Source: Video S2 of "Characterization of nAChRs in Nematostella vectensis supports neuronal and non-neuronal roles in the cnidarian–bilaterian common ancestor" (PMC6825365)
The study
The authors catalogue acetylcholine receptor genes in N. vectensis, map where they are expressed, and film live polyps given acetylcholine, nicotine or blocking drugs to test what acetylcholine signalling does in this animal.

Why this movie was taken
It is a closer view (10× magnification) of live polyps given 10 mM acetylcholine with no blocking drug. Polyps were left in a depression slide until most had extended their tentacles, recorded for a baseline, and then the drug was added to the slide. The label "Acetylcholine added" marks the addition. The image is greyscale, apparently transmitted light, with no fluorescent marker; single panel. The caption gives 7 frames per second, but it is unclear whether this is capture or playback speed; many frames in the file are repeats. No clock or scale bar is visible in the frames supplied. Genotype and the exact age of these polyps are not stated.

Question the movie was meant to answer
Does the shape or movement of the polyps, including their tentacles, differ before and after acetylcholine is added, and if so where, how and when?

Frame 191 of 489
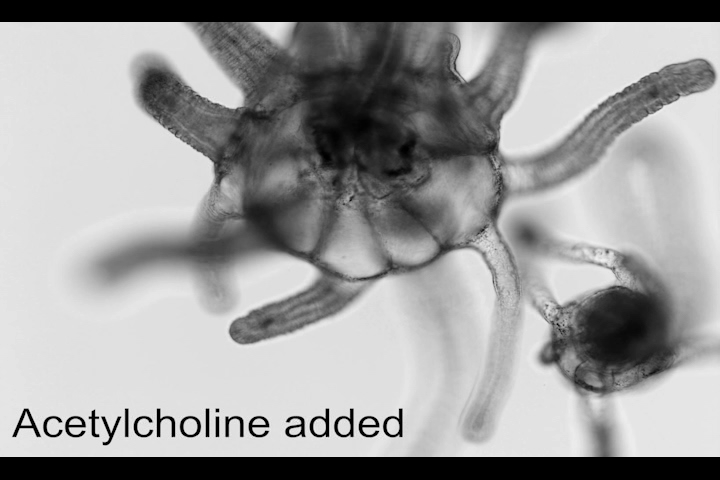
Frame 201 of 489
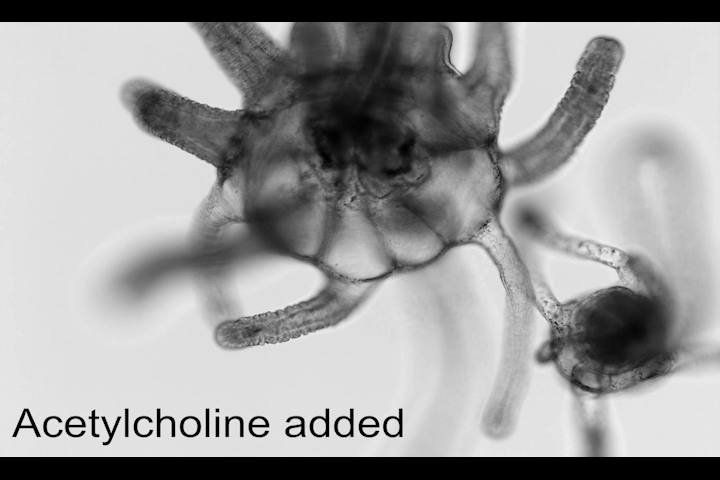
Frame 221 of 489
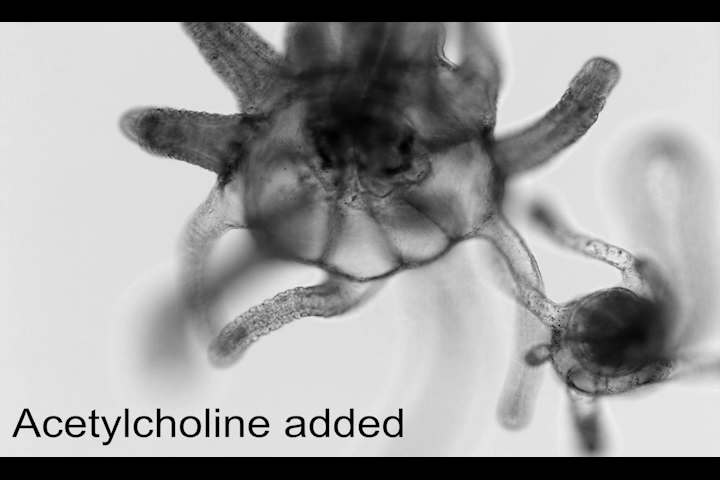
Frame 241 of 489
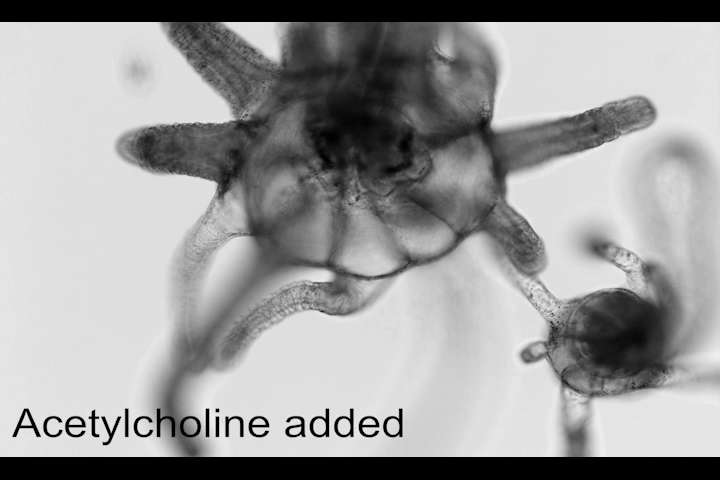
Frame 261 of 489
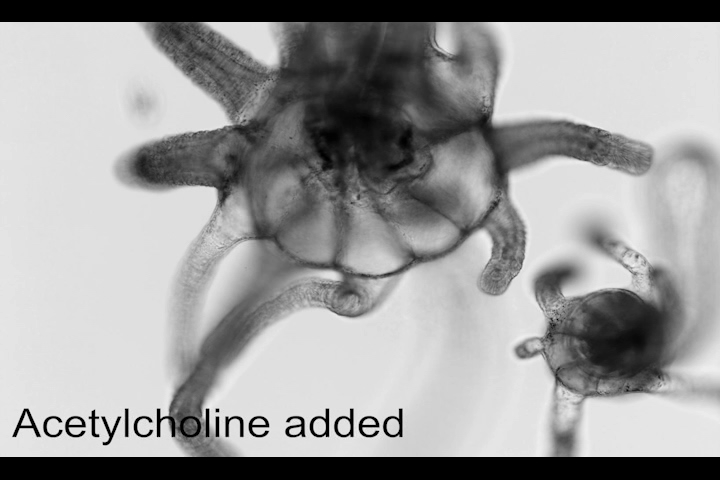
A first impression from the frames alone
After shortening, tentacles on both sides sweep toward the mouth end and stay curled there, resembling a feeding posture. Seen: around 191-201 the two side tentacles point outward and back toward the column. They pass through horizontal (221-261), then curve toward the mouth end from 291 in near mirror image. The former holdout hooks beneath the head from 261. The posture persists to the end as the tentacles lengthen, with only a small head shift. Inference: muscle on the mouth-facing side may keep tone longer than the opposite side, making a second, slower phase after shortening. Established: cnidarian feeding commonly includes bending tentacles toward the mouth. Whether acetylcholine evokes a feeding-like programme here is unknown. The far-side tentacle does not curl, so it is not universal.

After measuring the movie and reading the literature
Some tentacles hook mouthward during recovery from acetylcholine
In one closely filmed sea anemone, 3 of about 6 tentacles that can be followed hooked toward the mouth end after an acetylcholine-triggered shortening, but such hooks also appear in animals given only medium and part of the swing is the head turning, so nothing shows evoked feeding.

A Nematostella polyp given acetylcholine first shortens its tentacles, then lets them lengthen. The first reader saw tentacles swing from pointing back along the column to hooking toward the mouth end, and proposed a slower, feeding-like phase.

What is missing comes first. The decisive test, bend direction in many polyps at 10x after medium and after acetylcholine, cannot be run on these files, and there is no prey comparison. The movie shows one polyp closely. In it, 3 of about 6 followable tentacles hook mouthward.

That movement is real. In hand tracings, the left tentacle's tip goes from 41 degrees toward the column at frame 201 to 141 degrees past outward on the mouth side at 481; the right goes from +72 to -93 by 321 and is -68 at 481. But the head itself turned 23 degrees, not a small shift. Once this is removed, the left tentacle's base has not swung; only its outer part bent. The sides end with different shapes, an arc and an elbow, and two right-hand tentacles were already bent mouthward at 141-161, before the proposed second phase.

The cause is not shown. On the left, the tentacle clears from its base outward while the tip stays dark, consistent with a still-short outer part carried on a slack base. The right contradicts this as a general account: its hook formed between 261 and 301 with no net lengthening and a base still dark. A mouth-side muscle that holds or gains tone would fit, but ridges mark both edges of the left tentacle, so the images do not single out that side.

The control speaks against a drug-specific posture. In the medium-only movie, one polyp that contracted without drug re-extends with mouthward hooks, and another has mouthward-arched tentacles before anything is added. Not all agrees: that second polyp, after its own contraction, first re-extended with forward-pointing tentacles and no clear hooks. In the low-power acetylcholine movie, 1 of 3 enlarged polyps passes through a clear incurved basket, and it was incurved beforehand. Under nicotine tentacles do not re-extend. Nothing marks feeding: tips do not reach the mouth, and the authors report no pharyngeal response.

The paper reports shortening and relaxation. Neither the passages nor the experimental figures I opened describe bend direction, and my searches found no paper that does. I take this as an undescribed detail of a described recovery, probably ordinary tentacle behaviour (about 70%), and would not pursue the feeding reading.

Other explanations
1. Mouth-facing muscle keeps tone longer or contracts actively (first reader's mechanism): about 40% as a contributing cause, not exclusive of the best reading. For: right tentacle bends before lengthening. Unresolved: ridges mark both convex and concave edges of the left tentacle by eye, so no one-sided tone is shown. PMC4088927 puts the tentacle longitudinal muscle in ectoderm and the ring muscle in endoderm; passages read mention no mouth-side specialisation.
2. Acetylcholine evokes a feeding-like programme: about 5%. For: three tentacles bend mouthward. Against: about half of the followable tentacles do not, tips do not reach the mouth, the authors report no pharyngeal response, and the bends occur in medium. No prey test exists here.
3. Head rotation or tilt alone: about 5%. It explains the left base swing, not tip turns of 141 and 92 degrees. Out-of-plane tilt cannot be measured.
4. Contact with the small neighbour or slide: about 10% as contributor. The right tentacle and holdout lie close to the small polyp's tentacles from about 301; the left is free and curls most.
5. Splice or repeats: about 1%.

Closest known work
Nearest, opened: PMC6825365 (the source): same animals, drug and movie; reports shortening then relaxation. Left as new: only that 3 of about 6 tentacles in one polyp bend mouthward during recovery, with no evidence that the drug sets that direction. PMC4088927 (opened in passages): anatomy of tentacle longitudinal and ring muscle in this species; no drug, no bending kinematics in the passages read. Titles and openings only: PMC7287070 (GLWamide and polyp contraction in a coral) and PMC8144215 (a neuron subset driving Hydra motor circuits). Searches on feeding, curling and cholinergic behaviour found no open paper reporting mouthward bending in recovery from acetylcholine. Bending of tentacles to the mouth in cnidarian feeding is general knowledge, not tested here.

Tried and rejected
Splices or repeats as cause: rejected. Head rotation as sole cause: explains the left base swing, not the curl. Base-to-tip relaxation as a general cause of the hooks: holds for the left tentacle, contradicted for the right. One-sided ridging as evidence for mouth-side tone: inconclusive by eye. Some brightness samples are unreliable: right distal samples at 431-481 (about 223) fell on background, and left 90% samples at 201-261 (105-154) and 481 (132) lie at a blurred tip, so they do not test the order. Curl direction was not counted across the 1x movies: tentacles overlap and are a few pixels wide. No time scale is claimed because the true frame interval is unclear.

